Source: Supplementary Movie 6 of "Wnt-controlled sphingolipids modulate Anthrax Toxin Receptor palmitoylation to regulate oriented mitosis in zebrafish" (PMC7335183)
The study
The authors film dividing dorsal epiblast cells in live zebrafish gastrulae and test whether sphingolipids and Wnt signalling affect division orientation. One tool is a CRISPR allele, sptlc1 ug105, a 10-base deletion in the gene for a subunit of serine palmitoyltransferase, the first enzyme of sphingolipid synthesis.

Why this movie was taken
It belongs to a set comparing sptlc1 genotypes and morpholino-injected embryos. From the movie order it is most likely an sptlc1 ug105/+ heterozygote, but no label confirms this. Single panel: chromatin marked by H2A-GFP (grey), confocal imaging from about shield stage (6 hpf) at room temperature. Animal pole is up, so the animal-vegetal axis is vertical. Red double-headed arrows, added by the authors, mark division axes; those in the first frame are still there in the last. Methods give z-stacks every 2 min for about 2-3 h; no clock or scale bar is visible in the frames seen.

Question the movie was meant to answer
How are epiblast cell divisions oriented relative to the animal-vegetal axis in this embryo?

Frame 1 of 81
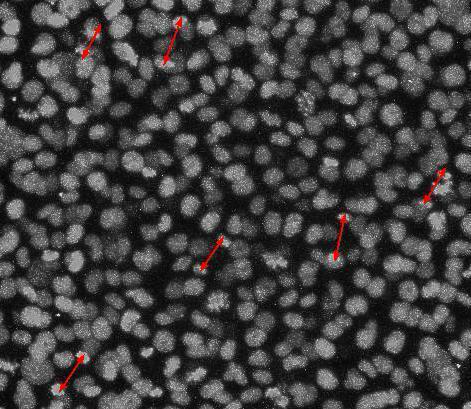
The dorsal epiblast of this zebrafish gastrula is a proliferating sheet a few cells deep, which will form ectoderm such as neural tissue while the embryo lengthens. H2A-GFP marks only chromatin, so membranes and spindles are unseen, and division direction must be read from how sister chromosome sets separate. In earlier zebrafish work, Wnt/planar polarity signalling (Frizzled, Dishevelled) and an anthrax-receptor, RhoA and formin pathway aligned dorsal epiblast spindles with the animal-vegetal axis, probably through cortical pulling on astral microtubules. Sphingolipids may help organise the membrane where such receptors act. This embryo, probably an sptlc1 heterozygote, would keep one intact copy of the gene, so the test is whether reduced synthesis capacity disturbs alignment.

The cells are cycling asynchronously: most nuclei are round or oval with diffuse interphase chromatin, while scattered cells hold brighter, compact chromatin, including a ragged bar near the left edge that is probably a metaphase plate. Several larger, dimmer nuclei may belong to the overlying enveloping layer. Six marked divisions have paired, condensed chromatin at most arrow ends, suggesting anaphase or telophase. All six axes lie roughly 10-35° from animal-vegetal, tilted the same way, so alignment looks biased but not exact; six divisions at one moment cannot establish the distribution.

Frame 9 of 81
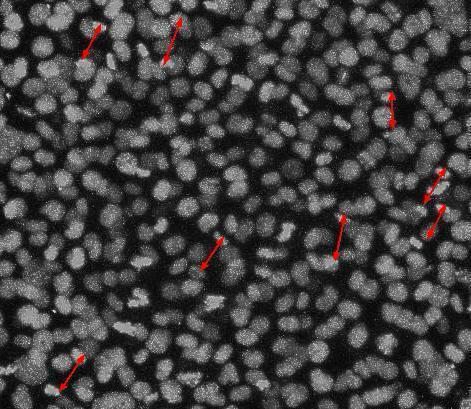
More epiblast cells pass from chromosome condensation into segregation over these eight frames (about 16 minutes at the stated interval), and their axes are not uniform. Two newly marked divisions separate about 1° and 26° from animal-vegetal, probably because cortical pulling had already oriented their spindles. In the second, the more vegetal chromatin set moves beyond its arrow, which records only one moment of separation.

Three further cells divide without arrows. One near the animal edge of the field and one in the center separate about 10-15° from the axis, while a cell between the two animal-most marked divisions separates about 70° off. The arrows therefore leave out aligned divisions as well as a misaligned one.

Elsewhere, a mottled, prophase-like nucleus becomes a compact oblique plate within about two frames, showing chromosome congression; its spindle would lie about 45° off. Other plates lie nearly across the axis, predicting aligned divisions, but one central plate stands steeply, with its inferred spindle about 60° off unless it turns before anaphase.

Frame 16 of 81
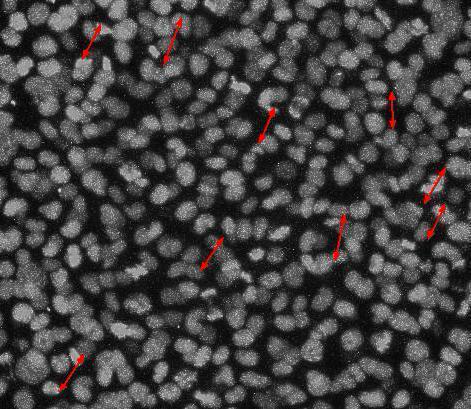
The spindles that were predicted to be aligned now start to prove so, and at least one cell appears to be turning its spindle. A plate lying across the animal-vegetal axis in the vegetal-central region holds for several frames, then splits within a few minutes into two bars separating about 10° from that axis. A newly marked division is tilted about 23°, in the common direction.

Nearby, the steep central plate swings from nearly along the axis to roughly 25-30° from lying across it. The likeliest cause is cortical pulling on astral microtubules rotating the spindle toward alignment, although tilting in depth could also change its outline. Not every spindle turns: the oblique plate formed from the mottled nucleus keeps its tilt for several frames and opens at the end, apparently entering anaphase. Other plates persist throughout, consistent with cells waiting at metaphase for complete chromosome attachment before a rapid anaphase.

The unmarked animal-side pair moves further apart, still about 70° from animal-vegetal, confirming a real misaligned division. Alignment thus remains a bias rather than a rule, and one outlier cannot be pinned on reduced sphingolipids.

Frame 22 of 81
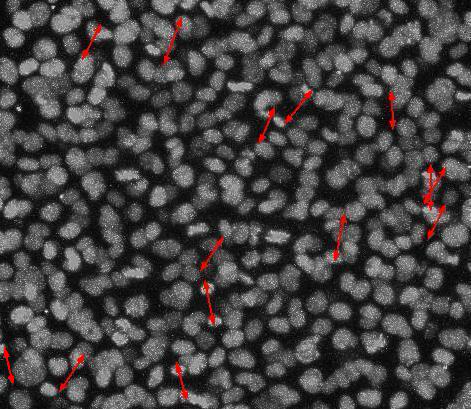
Cells that had held metaphase plates now release into anaphase, and the marked axes spread to both sides of animal-vegetal. Five divisions gain arrows: one near the right margin is almost exactly aligned, three vegetal ones lie about 11-15° off but tilt opposite to the earlier group, and one beside the central pair is about 40° off. The shared tilt noted at first is therefore not a fixed skew, although most axes still lean that way. One of the vegetal three is the pair that had begun splitting at the last note, and it kept its axis as it separated. The 40° division comes from the oblique plate formed earlier from the mottled nucleus, so that spindle divided close to the tilt it already had, without correction.

The right-margin plate resolves into two bars within about two frames, as expected when cohesin cleavage frees all sister chromatids together.

The cell seen turning earlier continues: its plate swings from about 25-30° to nearly across the axis, then wavers by several degrees without dividing. This supports spindle rotation into alignment, probably by cortical pulling, and makes a chance depth-tilt less likely.

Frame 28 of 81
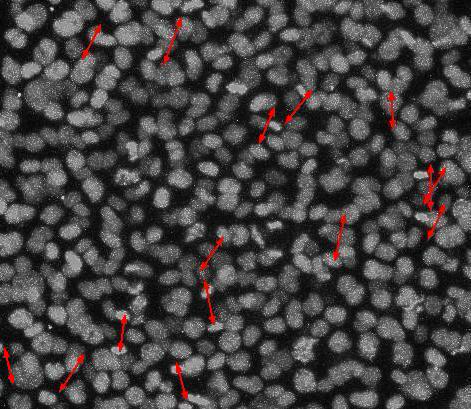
Three epiblast cells carry out well-aligned anaphases. The central cell followed while turning loosens its plate and splits, its two sets moving apart within about 5° of animal-vegetal. Its inferred spindle had been about 60° off before it turned, so this spindle aligned first and then divided along the axis it reached. In the vegetal-left region, two chromatin bars separate early in the interval and are marked about 8° off; a neighbour's plate, lying across the axis, splits toward the end. About 11 of the 15 marked axes now lie within 30°, with the rest mostly just beyond, against roughly a third expected from random orientation in the plane. That is a strong bias, although unmarked divisions, both aligned and misaligned, are left out.

The right-margin and 40° central pairs keep their axes while their chromatin stays condensed.

Not every spindle settles before anaphase. Left of center, a compact plate opens abruptly into a ragged patch. It is probably tipping to face the viewer as its spindle tilts in depth, though lost chromosome alignment is possible. Depth tilting therefore remains a real complication for in-plane angles. An animal-side plate stays unsplit, lying nearly across the axis, while a spiky vegetal nucleus indicates another cell in prometaphase.

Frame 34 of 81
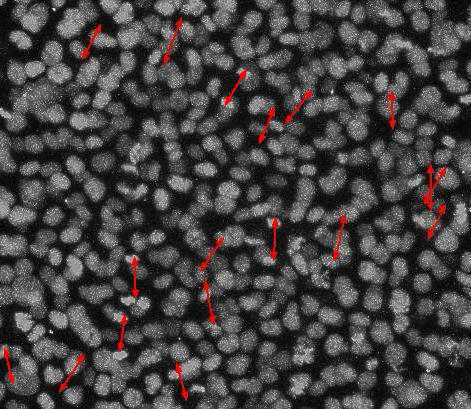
Three more epiblast divisions gain arrows, two of them almost exactly along animal-vegetal: the central cell that had turned (about 3°) and its vegetal-left contemporary (about 1°), whose sets, already split, keep moving apart. New anaphases also begin. The animal-side plate had long lain nearly across the axis; it briefly looks ring-like, splits close to the axis, then its two sets swing to about 30° within some three frames as they separate. An aligned plate therefore does not guarantee an aligned division, and the axis can still shift early in anaphase, through cell shape, neighbours or depth tilt. In the vegetal-right region, a spiky nucleus gives way to two sets separating roughly 30° off in the opposite direction, without an arrow. Roughly 13 of 18 marked axes now lie within 30°, sustaining the bias.

Left of center, a ragged chromatin patch resolves into two short bars roughly along the axis by the end. This looks like anaphase, so depth tilting explains the patch better than lasting chromosome misalignment.

The right-margin sister sets grow broader and dimmer, suggesting decondensation as daughter nuclei re-form. Another spiky vegetal nucleus stays ragged throughout, in prolonged prometaphase or with its plate seen face-on.

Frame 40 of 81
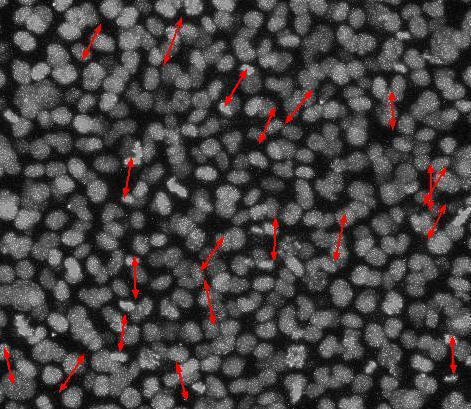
Two more epiblast cells are marked dividing along the animal-vegetal axis, bringing the tally to about 15 of 20 marked axes within 30°. Left of center, the two short bars draw apart to about 10° off the axis, confirming anaphase in the cell beside the ragged chromatin. A vegetal-right pair separates at about 2°.

Two other cells divide without arrows so far. Just right of center, a thin plate dissolves within a frame or two and gives two sets about 25° off the axis; in the animal-right region another plate splits close to the axis.

Other spindles are still being positioned. A right-margin plate swings from nearly along the axis to about 45°, turning its inferred spindle toward alignment, again probably through cortical pulling. Left of center, an oval nucleus condenses into a ragged plate whose present tilt predicts a division about 40° off, which can test whether correction comes before anaphase.

A vegetal-right mottled nucleus compacts, looks bar-like, then broad again, so its plate may be rocking in depth. The spiky vegetal nucleus now forms a rosette, favouring chromosomes viewed along the spindle, though delayed prometaphase remains possible.

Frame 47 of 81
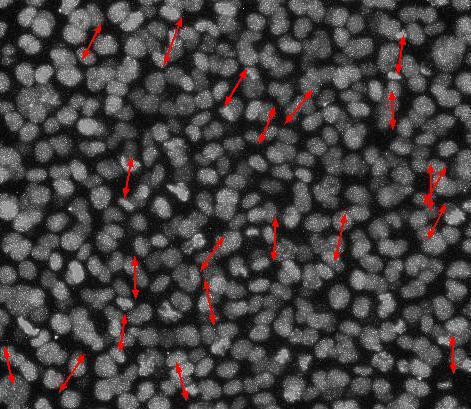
The epiblast keeps producing both aligned and poorly aligned divisions. Near the animal-right region, a pair already separating at the last note moves further apart and is now marked about 8° from animal-vegetal, making roughly 16 of 21 marked axes within 30°.

The vegetal rosette condenses into a bar lying along animal-vegetal, loosens into a ring, then splits into two sets whose axis goes from about 50° to nearly 70° off as they separate. This favours a face-on plate that tipped in depth before anaphase, rather than a stalled prometaphase. It has no arrow yet. The vegetal-right plate that had been rocking also divides, unmarked, about 25° off, while another nucleus nearby becomes coarsely mottled, suggesting mitotic entry.

The right-margin spindle keeps adjusting. Its plate first steepens slightly, then swings until its inferred spindle lies only about 25-30° off the axis, and finally looks short and broad, through depth tilt or anaphase onset. Such back-and-forth could reflect competing cortical pulls rather than one smooth rotation.

The ragged plate left of center remains oblique and undivided, leaving its correction test open.

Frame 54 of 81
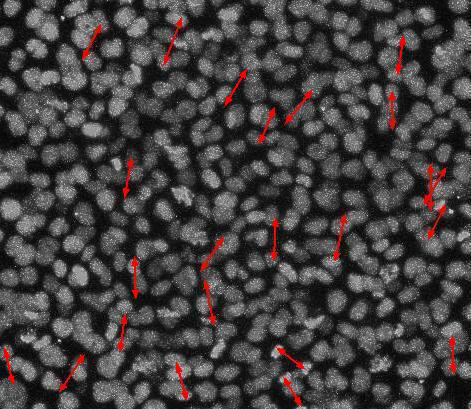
Anaphases on visibly oblique axes weaken the alignment bias. Two neighbouring vegetal cells are marked: the more vegetal one splits and is marked about 30° from animal-vegetal, while its neighbour, the former rosette that had already separated, receives an arrow about 50° off although its chromatin sets lie nearer 70°. The right-margin plate also splits, unmarked, about 30° off and drifting toward 40°. All three tilt opposite to the earliest group, which could reflect a shared local cue such as tissue tension, or chance. About 16 of 23 marked axes lie within 30°.

One spindle is corrected very late. In the vegetal-left region, an oblique plate holds its inferred spindle about 50° off for many frames, opens over about two frames, then splits about 15-30° off. Rotation just before anaphase onset, probably by cortical pulling, fits best, with some depth tilt.

The ragged plate left of center has not been corrected in the plane: it broadens, then returns to its oblique tilt without splitting. A vegetal-central cell also holds a steep plate, predicting another misaligned division unless its spindle turns.

In the marked pair about 10° off axis, the vegetal chromatin set becomes rounder and dimmer, consistent with its daughter nucleus re-forming.

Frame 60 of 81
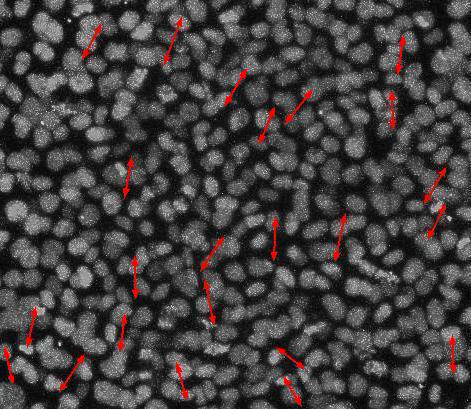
Spindle correction is visible again in the vegetal-central epiblast. The steep plate that predicted a misaligned division broadens, narrows, then lies nearly across animal-vegetal, so its inferred spindle, at first about 55° off, now points near that axis. The brief broadening suggests the spindle also tilted in depth as it turned, probably under cortical pulling. It has not yet divided.

The ragged plate left of center meets its test differently: it rounds up, then splits about 27° off the axis, not far from the tilt it had held for many frames. Three more cells open their plates around the same time, two in the vegetal-left region, one of them close to the axis, and one on the animal side. None of these four has an arrow yet. The vegetal-left pair that had just split is newly marked about 12° off, so about 17 of 24 marked axes lie within 30° and the bias persists. The authors drop one aligned right-margin arrow partway through, so the displayed arrows are not a full cumulative record.

A mottled vegetal-right nucleus condenses end to end with a neighbouring plate, giving a long, speckled oblique band that probably belongs to two adjacent mitotic cells.

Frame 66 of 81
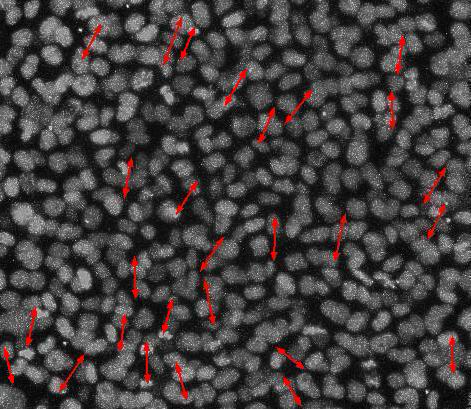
Four epiblast divisions that began around the last note are now marked, so divisions continue despite the sheet's asynchrony. Two vegetal-left pairs lie about 2° and 14° off animal-vegetal, an animal-side pair about 23°, and the pair from the ragged plate left of center about 33°. Roughly 20 of 28 marked axes now fall within 30°, so the bias holds. The three tilted axes lean the same way as the earliest group, but opposite tilts elsewhere still argue against a fixed skew.

The vegetal-central plate that had lined up does divide. It tilts back, loosens, and splits into two sets about 25-29° off the axis, so the earlier correction was only partly kept. A vegetal-right cell also splits close to the axis at the end, without an arrow yet.

An animal-left cell shows its chromosomes reorganizing: a ragged, briefly ring-like cluster becomes a compact bar within about three frames, probably a plate tipping from face-on to edge-on, though late congression could contribute. The bar lies steeply, predicting a poorly aligned division unless the spindle turns.

The long speckled band resolves into two adjacent oblique plates, consistent with two neighbouring cells in metaphase.

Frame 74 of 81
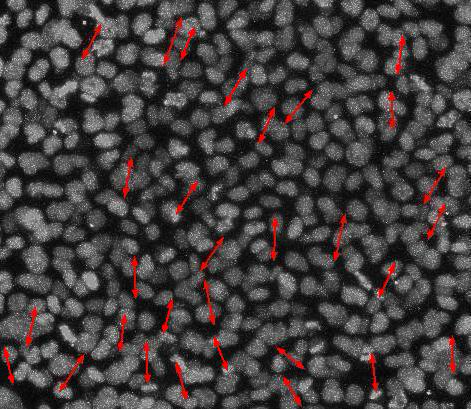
Two neighbouring spindles in the animal-left epiblast appear to be corrected. The steep plate that predicted a poorly aligned division opens into a ragged patch, then returns as a broad bar lying across animal-vegetal; its spindle probably tipped through depth as it turned under cortical pulling, and it has not yet divided. Beside it, an oblique plate whose spindle had been about 40-50° off turns to about 20°, then opens and begins to split near the axis.

Four more divisions are marked: about 6° (vegetal-right), 23° (the vegetal-central cell that had already split), 25° (right of center) and 36° (animal-left). Roughly 23 of 32 marked axes now lie within 30°, so the bias holds. The animal-left arrow is missing from the last frame although condensed chromatin remains near both ends. Another vegetal-right cell splits near the end, not yet marked.

Of the two adjacent oblique plates, one gives way to the 25° division, almost perpendicular to its former bar, while the other remains undivided with its spindle about 50° off.

A new compact plate in the vegetal-left region lies steeply, so spindle positioning there is still incomplete.

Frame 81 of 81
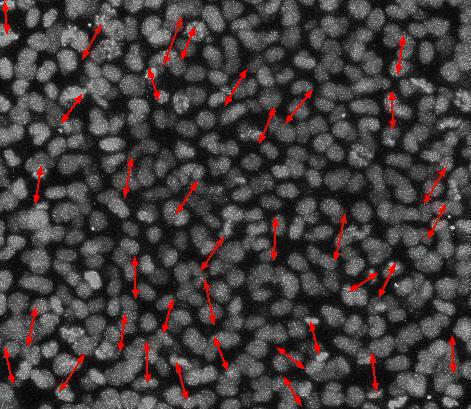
Epiblast spindles are not always corrected before anaphase. Right of center, the remaining oblique plate loosens and gives way to a division marked about 57° off animal-vegetal, the most tilted arrow so far and roughly perpendicular to its former plate. This cell divided along the misaligned axis it already held. In contrast, the animal-left spindle that had turned beside the steep plate completes a division about 17° off.

Three other newly marked divisions lie about 5°, 8° and 15° off, in both tilt directions; the animal-left 36° arrow is restored rather than new. Roughly 27 of 37 marked axes now fall within 30°, against about a third expected at random, and the bias persists to the end. Unmarked divisions, some aligned and some not, make that fraction approximate.

Other spindles remain unsettled: the animal-left plate that looked corrected opens again into a rounded, ragged cluster, and the steep vegetal-left plate broadens, both probably tipping in depth. Right of center, another nucleus becomes coarsely mottled, suggesting mitotic entry.

Alignment evidently survives in this embryo, but judging any sphingolipid effect requires the other genotypes.

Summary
The dorsal epiblast is a proliferating sheet in which each cell positions its spindle before separating its chromosomes. H2A-GFP shows only chromatin, so spindle direction is inferred from metaphase plates and sister sets. At the stated 2 min per frame, the movie spans about 160 min. Divisions were asynchronous throughout, and several daughters' chromatin dimmed and rounded as their nuclei re-formed.

Some spindles turned first. A central one went from about 60° off the axis to nearly aligned between about 24 and 40 min, then divided within about 5° of it at about 48-50 min. A vegetal-left one stayed about 50° off until about 98 min, then split and was marked at 12°. Others kept their tilt and divided about 40°, 30° and 57° off. Axes usually held after anaphase began, but one animal-side pair swung from near alignment to about 30° as it separated. Cortical pulling on astral microtubules, known from earlier zebrafish work, probably drives the rotation, but no cortex, microtubule or force was seen here.

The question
Marked divisions were biased toward the animal-vegetal axis: 27 of 37 lay within 30° and 33 within 35°, against about a third expected within 30° from random in-plane orientation, and only two exceeded 45°. The axes lean slightly one way (mean about 10°), which may reflect mounting. Frames 22, 40, 60 and 81 show the bias persisting as the sample grows.

The movie answers the question partly. Several divisions carry no arrow: one lies about 70° off, but at least six others lie roughly 10-40° off, so omissions need not inflate the bias much. Arrows are hand-placed, one understating a nearly 70° division as about 50°, and depth tilt is hidden. The embryo's genotype is unconfirmed. Two companion movies help: in Supplementary Movie 5, 28 of 40 marked axes lie within 30°, much like here, whereas in Supplementary Movie 7 only 10 of 30 do, with no preferred direction. If these are wild-type and homozygous mutant siblings, which their order suggests but no label shows, one intact sptlc1 copy suffices for alignment.

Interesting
1. Division tilt may vary by region. By frame 81, eight of the nine marked axes tilted more than 5° in the opposite direction lie in the vegetal half, and three unmarked divisions toward the right, in the vegetal half or at its border, share that tilt. This could reflect local tissue flow or tension, or curvature and mounting. Confidence is low to moderate. Mapping angles against cell flow and the midline in several embryos would test it.

2. Some plates swing back and forth or seem to open and close (frames 40-47 and 66-81), suggesting competing pulls in three dimensions. In-plane turning is fairly certain; depth tipping is probable. Labelled microtubules and centrosomes tracked in the original z-stacks, with dynein inhibited, could separate rotation from loosened chromosome alignment.

3. Correction does not seem required for anaphase. Oblique plates gave way to divisions near their held tilt (about 40°, frames 9-20; about 30°, frames 40-64; 57° by frame 81), while another spindle turned only just before splitting (frames 50-54). Anaphase timing may therefore not wait for planar alignment. Confidence is moderate for these cells, low as a rule. Measuring metaphase duration against final three-dimensional angle would test it, including after spindle alignment is perturbed.

